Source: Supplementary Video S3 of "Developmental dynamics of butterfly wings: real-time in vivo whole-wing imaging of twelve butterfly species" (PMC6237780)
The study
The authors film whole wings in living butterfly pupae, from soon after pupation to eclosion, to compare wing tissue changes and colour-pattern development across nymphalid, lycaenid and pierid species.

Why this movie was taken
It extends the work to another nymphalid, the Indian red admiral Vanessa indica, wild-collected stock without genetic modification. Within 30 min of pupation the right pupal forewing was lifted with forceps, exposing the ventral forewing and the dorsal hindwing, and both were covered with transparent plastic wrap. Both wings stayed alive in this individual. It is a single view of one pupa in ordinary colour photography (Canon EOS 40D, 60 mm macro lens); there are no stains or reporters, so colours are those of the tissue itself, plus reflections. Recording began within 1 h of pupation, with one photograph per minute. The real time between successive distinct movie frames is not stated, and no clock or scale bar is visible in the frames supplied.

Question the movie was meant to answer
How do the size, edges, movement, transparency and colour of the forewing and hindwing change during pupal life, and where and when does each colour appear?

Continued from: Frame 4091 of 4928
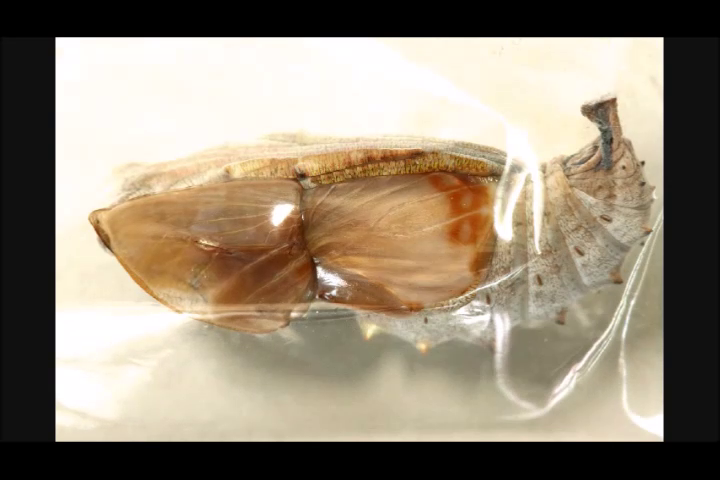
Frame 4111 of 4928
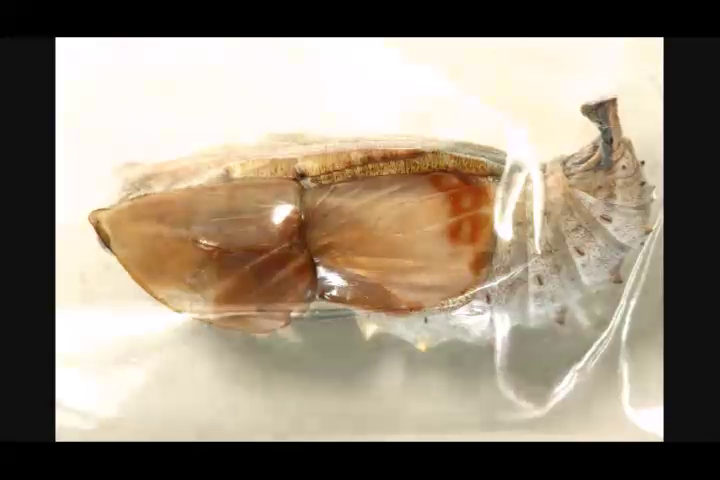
The hindwing scale cells are probably still adding red pigment to the marginal band, and a second region is starting to colour. The band turns a slightly deeper red against the beige tissue inside it, and the pale spots between the veins stand out a little more clearly. At the same time a faint orange tint grows in the central and basal hindwing, away from the band. The forewing apex and the hindwing's pale middle keep their colour balance, so lighting does not explain either change. The base of the forewing, near the overlap, may be reddening slightly too.

The band's inner border does not visibly advance. This suggests that scale cells already inside the band are filling, with no new cells recruited at its edge. The spots keep their places and remain pale, without clear blackening, which fits cells with a different fate that may make melanin later.

Tracheae still show through the beige parts, and neither wing retracts. The abdominal segments hold position, and their paler tone comes from lighting.

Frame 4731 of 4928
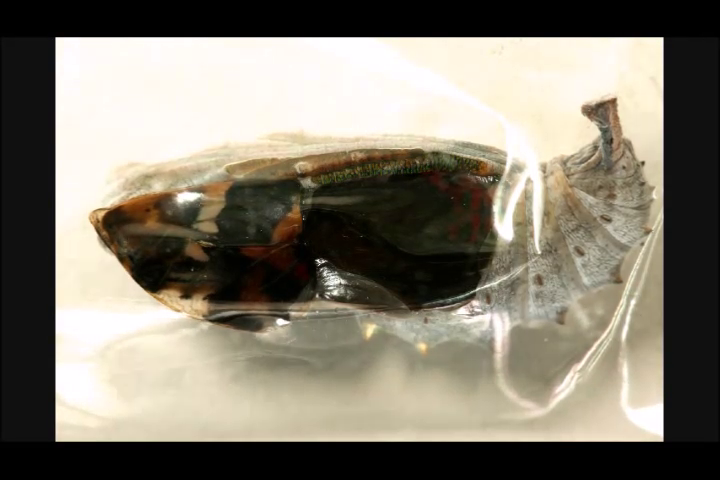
Scale cells in both wings complete most of their pigmentation, warm colours first and dark ones after. The hindwing band deepens to crimson while the basal and central hindwing turn orange-brown, probably scales and hairs making a brown pigment. The forewing, patternless until now, reddens near its base and turns orange toward its apex.

Dark blocks then appear in the forewing from about frame 4260, closely followed by patches between the veins just inside the hindwing band and then by the band's pale spots. This confirms the earlier prediction that the spot cells would darken later; the dark pigment is probably melanin. Darkening spreads across the costal hindwing with tissue along the veins lagging as pale streaks, and the orange-brown base darkens last, until nearly the whole hindwing looks black. In the forewing it reaches the outer parts late, leaving orange-red areas and pale patches whose scales probably lack much pigment. Differently fated scale cells probably start pigment synthesis at different times.

Once the wing is dark, a curved border separates a greyish from a glossy black part. It crosses the veins, and its outer part follows a faint line already present before pigmentation, so contact between wing and covering is likelier than pattern. The abdomen holds position, and eclosion has not begun.

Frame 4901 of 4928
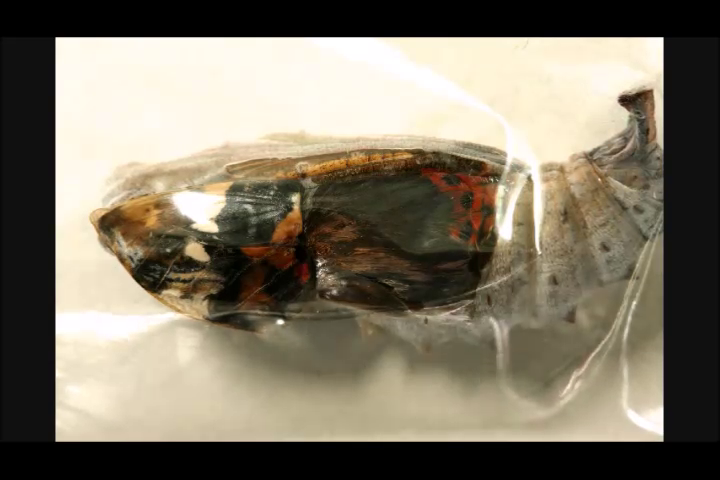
The adult inside is probably drying and separating from its pupal case shortly before eclosion. The first half is slow: the gold-tipped tubercles lose their shine and the antennal strip loses its green stippling and darkens beneath its sheath. Then, from about frame 4830, the abdomen lengthens quickly, its segments spreading and carrying the cremaster outward, while its grey cuticle turns yellowish and more see-through. In insects generally, moulting fluid is resorbed and air enters before eclosion, which would fit these changes, though lighting shifts too.

The wings brighten just after the abdomen starts to move. From about 4850 to 4880 the hindwing band turns from dim crimson to bright orange-red around sharp black spots, starting in part at its edge, while brown hair-like streaks appear toward the wing base and the forewing's pale patches whiten. This is too abrupt for new pigment alone; drying scales probably scatter more light. The returning brown lies where the base was orange-brown before it darkened, so those scales probably only looked black while wet. The curved border across the hindwing persists, still suggesting a contact difference. The adult has not emerged.

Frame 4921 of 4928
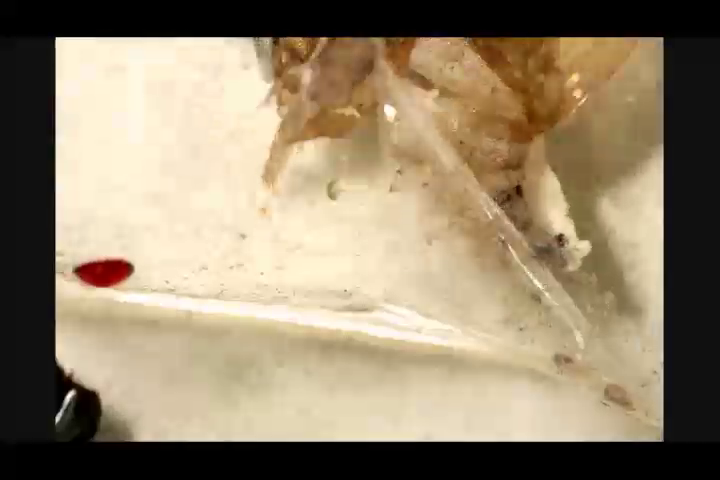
The adult has very probably eclosed, a sudden end to the slow drying and loosening described before. Within a few frames the patterned body leaves the field, at first leaving only a tuft of fine dark filaments, perhaps shed hair-like scales. Crumpled, translucent amber fragments then appear and shift position. They look like the emptied pupal case, and they carry none of the black and red pattern, as expected if those pigments sit in adult wing scales and the tan belongs to pupal cuticle.

A red drop beside the fragments is probably meconium, the stored pupal waste that newly emerged butterflies expel, often reddened by ommochrome-related products. It looks narrower later, perhaps through spreading or draining.

A dark, glinting object changes place nearby and may be part of the adult, but I cannot identify it. Neither the splitting of the case nor wing expansion is visible, so these frames cannot show whether the exposed wings inflated normally.

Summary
The pupal wings begin as thin, translucent epithelial sacs carrying tracheae (frame 1). Pupal cuticle hardens and tans by frame 501, and both wings lose their green tone by about 1141. From about 694 to 1936 the hindwing contracts in brief pulses, and its tracheae shift lastingly at about 1400–1600. In the same period the forewing's edge reorganises: its brown sheet draws back from a fixed line until about 1500 and returns by about 1800, while a see-through front moves in from the outer cuticle. The hindwing then whitens, fastest at about 2350–2850, probably because unpigmented scales grow and scatter light, and changes little until about 3900. Scale cells then make pigment in stages. A marginal patch becomes a red band with pale spots (3961–4091), probably ommochrome; the hindwing base turns orange-brown and the forewing orange and red (to about 4250); dark pigment, probably melanin, follows in forewing blocks and hindwing spots (from about 4260) and spreads. This order suggests that scale cells hold different fates before colour shows them. From about 4830 the abdomen lengthens, and the colours then brighten, probably as the adult dries and loosens. By 4921 only what looks like the empty case, a red drop and a dark object remain, so eclosion very probably occurred.

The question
The movie answers most of this. Hindwing colour order is clearest: marginal red, basal orange-brown, then black spots and general darkening. The forewing colours later: orange and red, then dark blocks, with pale patches left. Transparency falls first in the hindwing and later, more weakly, in the forewing. Edges do change: the forewing's sheet retreats and returns, leaving a clear strip outside the wing, and hindwing tissue spreads toward its outer margin. Movement is mainly the hindwing's contraction pulses and the final abdominal lengthening. Cell death, which sheet moves, and wing expansion after emergence are not visible. There is no clock, but the side lighting returns about every 710 frames. If that is daylight, one frame is about 2 minutes and the movie covers about 6.9 days, close to the 7 days usual in such species (PMC8320941); the first red then appears about 1.4 days before eclosion.

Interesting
1. The hindwing pulses while the forewing, antennal strip and abdomen stay still, and its tracheae shift lastingly as the pulses weaken. On the daylight estimate the pulses run from about 23 to 65 h, within the 20–80 h reported for *J. orithya*, where both wings pulse (PMC3931798). I am sure of the movement, not its cause. The lifted forewing may be held by its covering. Imaging unlifted wings, and blocking flight-muscle activity or epithelial myosin, would test this.

2. The forewing's brown sheet retreats and returns while a second front moves inward to a new edge (about 1050–1800). This matches ventral shrinkage, dorsal detachment and re-expansion in *Z. maha* (PMC8320941), but damage from lifting could contribute. The motion is clear; the sheets' identity is not. Sections at these times, cell-death staining and unlifted controls would help.

3. Future black spots stay pale while red fills around them (4091–4111), then darken. Their cells may block red pigment synthesis before making melanin. I am fairly sure of the order, not the mechanism. Staged in situ hybridisation for ommochrome and melanin genes, with optix knockout, would test it.

